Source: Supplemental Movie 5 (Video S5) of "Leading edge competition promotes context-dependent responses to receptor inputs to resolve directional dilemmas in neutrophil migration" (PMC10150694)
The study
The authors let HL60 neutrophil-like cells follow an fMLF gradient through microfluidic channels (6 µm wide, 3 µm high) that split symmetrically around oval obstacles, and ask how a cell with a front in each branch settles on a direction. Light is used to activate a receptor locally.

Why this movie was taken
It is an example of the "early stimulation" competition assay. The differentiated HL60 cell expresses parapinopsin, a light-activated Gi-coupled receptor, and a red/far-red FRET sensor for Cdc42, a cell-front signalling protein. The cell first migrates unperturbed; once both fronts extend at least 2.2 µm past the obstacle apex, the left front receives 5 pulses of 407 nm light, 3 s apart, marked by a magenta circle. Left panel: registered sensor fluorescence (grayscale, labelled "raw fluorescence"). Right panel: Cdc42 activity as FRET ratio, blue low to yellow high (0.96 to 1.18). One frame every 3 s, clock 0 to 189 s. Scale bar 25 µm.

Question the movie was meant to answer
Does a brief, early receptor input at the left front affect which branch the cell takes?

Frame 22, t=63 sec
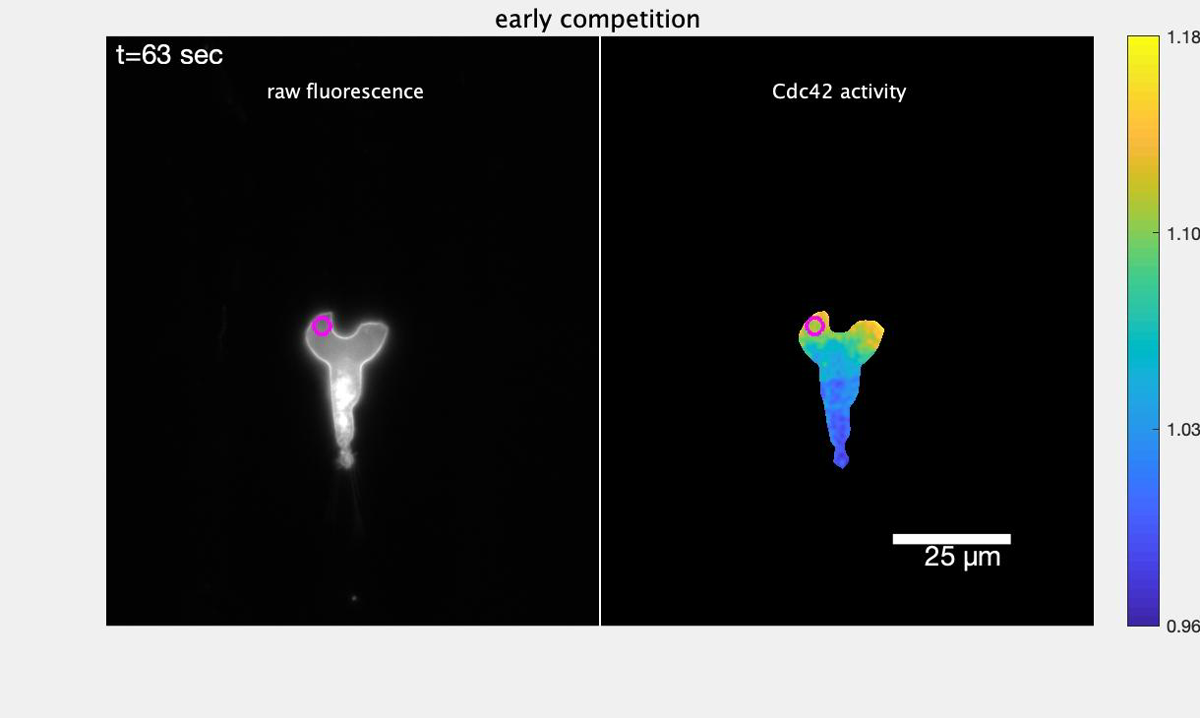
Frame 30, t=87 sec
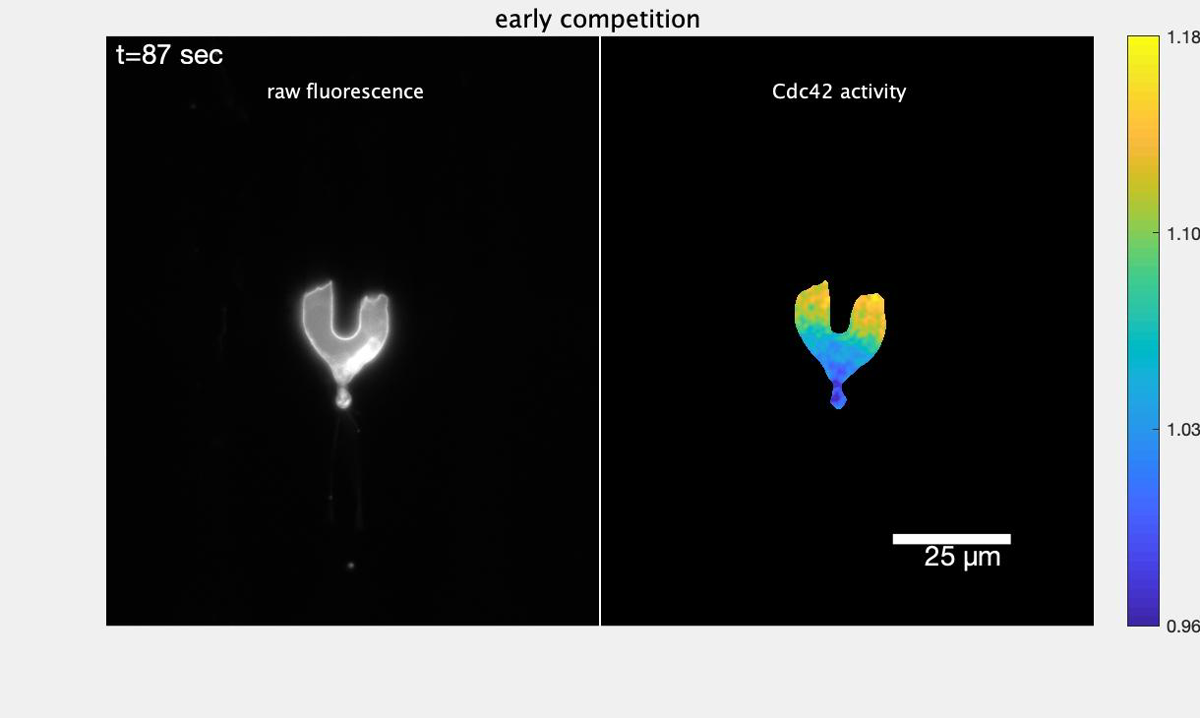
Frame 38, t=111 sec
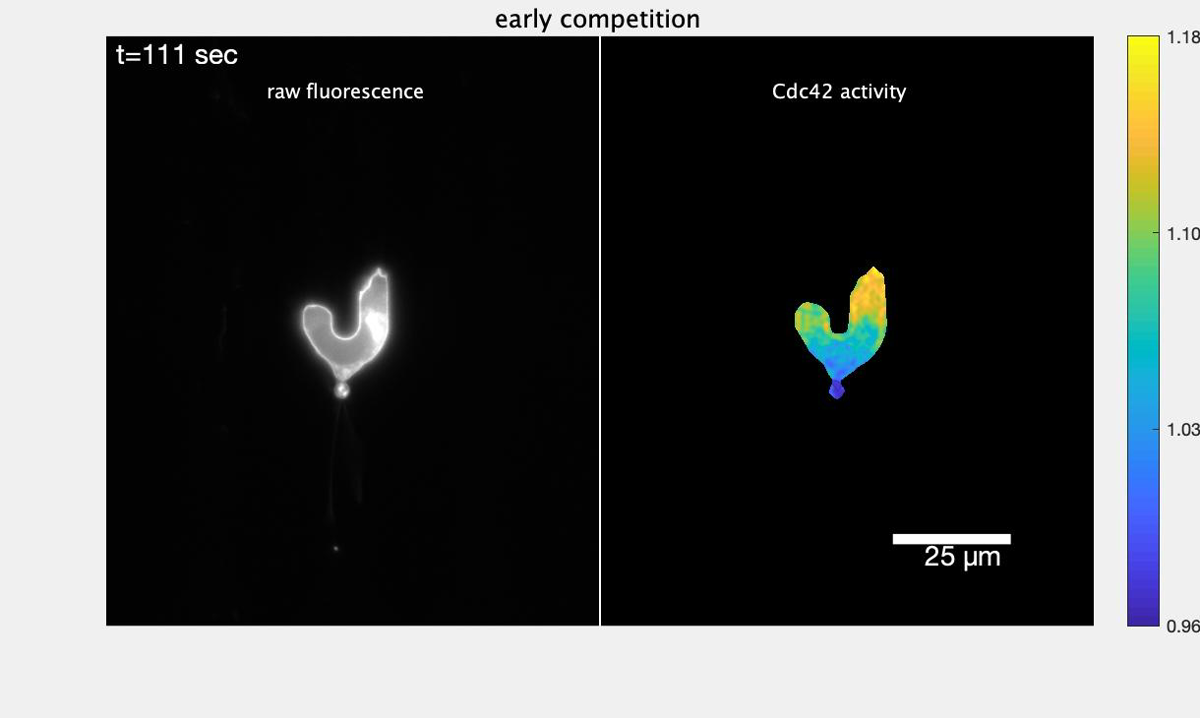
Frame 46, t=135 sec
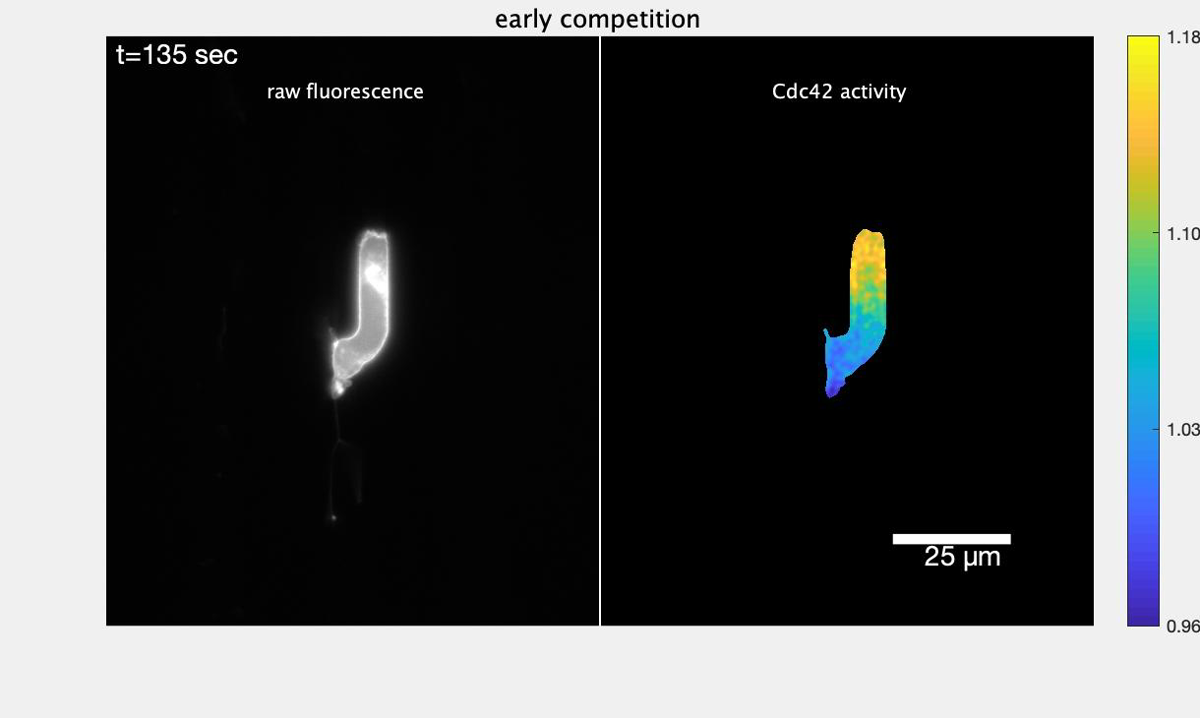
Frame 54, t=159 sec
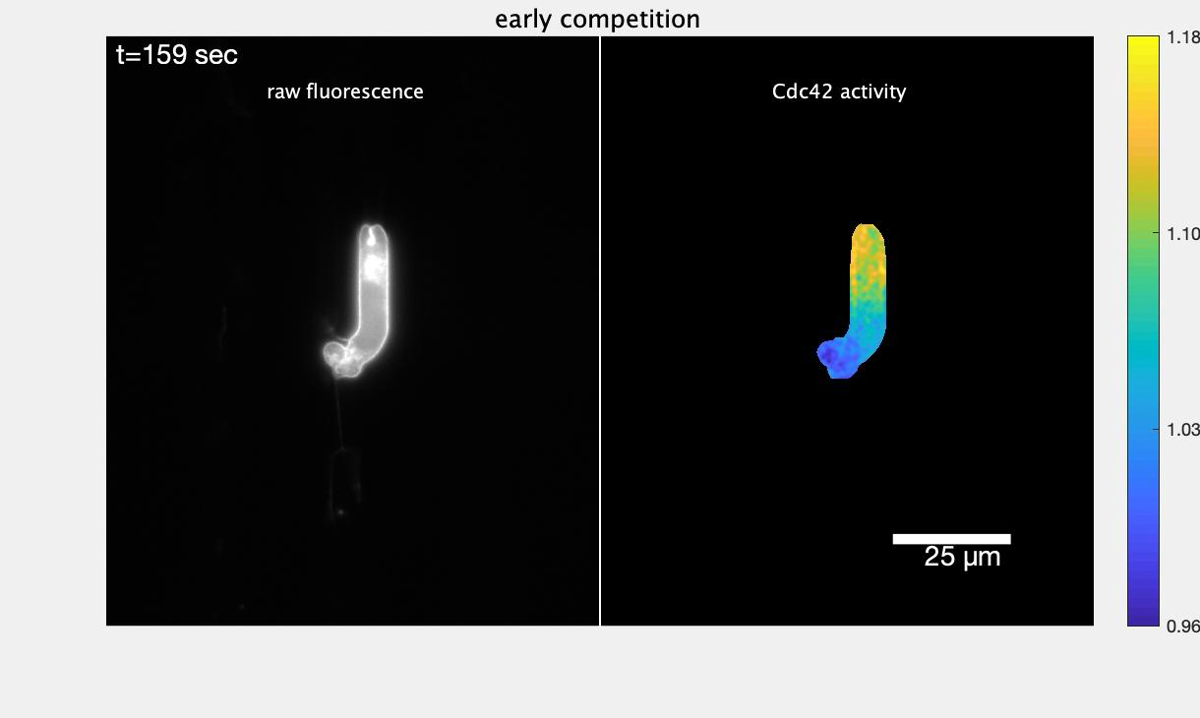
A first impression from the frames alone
Internal cell contents move toward the winning arm before that arm takes the lead. Seen: sensor-rich material is central up to about 78 s, then sits on the right-arm side of the fork from 81 s, while the left tip still leads by almost 3 µm. The tips draw level only at about 99 s, and the material then travels up the right arm. Leading-edge position therefore predicted the wrong branch at a time when the contents already pointed to the right one. Known: organelle or centrosome position helps set the path in some other leukocytes. Inference: this may be internal membranes near the microtubule organizing centre, and may bias or stabilize the right front against the brief left input. It could equally be passive, with the contents pushed into whichever arm offers less resistance.

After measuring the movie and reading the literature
Cell contents enter winning arm before trailing tip
In 1 of 5 filmed neutrophil-like cells, a bright clump of internal material slid into the eventually winning arm about 20 s before that arm's tip caught up; the other four show no consistent rule, and whether the material steers the cell was not tested.

What was not tested comes first. The material has no organelle marker, nothing displaced it, and only one early-stimulation cell is public. The one check available, four other sensor cells, does not support a general rule.

In this cell the rear carries bright sensor-rich material when the front splits. Light is given to the left front, whose tip moves nearly 3 um ahead, yet the right arm wins. The first reader noticed that the bright material had gone right before the right tip caught up. That is correct. The material turns rightward at 66-69 s, is 1.1 um right of midline at 81 s and 2.8 um at 87 s, when the left tip still leads by 2.8 um. The tips draw level at 99 s. Another midline, the channel axis, gives the same result. Both arms gain 5.4 um between 66 and 87 s; the left stalls at 87-90 s. Cdc42 at the tips differs lastingly only from 99 s; smaller differences before that are within scatter.

The full pattern occurs in 1 of 5 sensor cells. In S4 the material goes to the winner, but that arm was stimulated and already ahead. In S6 the brightest pool rests on the losing right side while a second pool lies in the left. In S7 and S8 granular material enters the losing left arm before it retracts, whereas the brightest few per cent lie on the winning side. Tip lead agrees with the outcome in these four; in S4 and S6 the leading arm was also the one stimulated.

The paper has tested the general idea on 100 events per dataset. Nucleus features predict only near retraction, microtubule features hardly at all, and nocodazole leaves decision time unchanged. Its Fig. 2H shows the nucleus drifting gradually to the winner, and its best model gains power about 15 s before retraction. The clear shift in S5, about 12 s before the left front shortens, fits that window; its first turn is somewhat earlier. I favour a body-level shift that accompanies resolution over a cue that chooses the arm. This is inference. In S2 the microtubule centre does lie towards the winner early, so an active role stays possible.

The clump also changes order: about 0.67 of cell length from the front before the split, 0.33 after. After the first turn no other sensor cell shows so full a change. Dendritic cells make a comparable switch in tight spaces (PMC12307229).

The observation is real and, for this cell, unreported in what I read, but it is one case of a known kind.

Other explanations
1. Chance: the clump falls into either arm and matched the winner once (about 15%). For: mixed sides in S6, S7, S8. Against: smooth, steady movement once begun in S5; S4 agrees.
2. Active bias by centrosome/Golgi position (about 12%). For: order of events in S5; in S2, which turned left, the microtubule centre was about 1.6 um left at 36 s and 3.3 um at 54 s while the nucleus centroid leaned about 0.7 um right (assumes equal panel widths; it was already about 1.3 um left at 12 s). Against: microtubule features are the least predictive in the paper; nocodazole causes no retraction-initiation defect or change in decision time; S6.
3. The early light on the left drove contents right (about 3%). For: the shift follows the start of the pulses. Against: continuous left stimulation in S4 is followed by leftward material (1 cell).
4. Artefact (<1%). Against: holds across thresholds and two midlines, steady saturation, visible by eye.

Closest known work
Nearest: PMC10150694 (source, opened): same assay; nucleus and microtubule position tested on 100 events and predictive only late or hardly at all. Left as new: one cell in which the sensor-bright material is right while the tip lead is wrong.
PMC12307229 (opened passages): dendritic cells put centrosome, Golgi and lysosomes ahead of the nucleus in tight spaces. Similar to the order change here; differs in cell type, narrower constrictions and marked organelles. Left as new: a possible instance in an HL60 cell, unmarked.
PMC7265309 (opened passages): in dendritic cells in pillar mazes the microtubule organizing centre keeps to the path the body takes, and remote protrusions retract. Differs: dendritic cells, microtubule-dependent.
Renkawitz 2019 (PMC7217284): seen only as a citation, not opened.

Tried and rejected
Rejected: saturation, threshold or midline artefact; faster right protrusion before the shift (equal gain 66-87 s); a lasting Cdc42 difference before the shift (none, though small differences are at noise level); a general rule that contents predict the winner.
Against or mixed: S6 brightest 5% at +1.5 to +2.4 um (losing side) from 153 to 177 s, while the 25% threshold gives -1.2 to -2.1 because a second pool is in the left arm; the S6 midline differs by 1.6 um between methods, and the channel axis would put both further right. S7: 25% threshold -1.0 to -1.7 (loser) at 111-129 s, but 5% threshold +1.4 to +1.7 (winner) at 129-135 s. S8: 25% threshold -0.3 to -0.7 (loser) at 39-51 s, but 5% threshold +3.1 (winner) at 39-45 s.
Order change: S5 0.67 to 0.33. Not in S8 (0.60-0.64 to 0.61-0.64) or S7 after its first turn (0.57-0.65 to 0.64-0.67); S4 only to about 0.5; S6 ends with two pools (about 0.8 overall). S7 is forward after its reversal (0.29-0.30).
A check printed nothing and was rewritten as a check. Five searches (21, 22, 30, 31, 39), titles and abstracts only, found no report in neutrophils. S1, S3 and S9 were not opened.

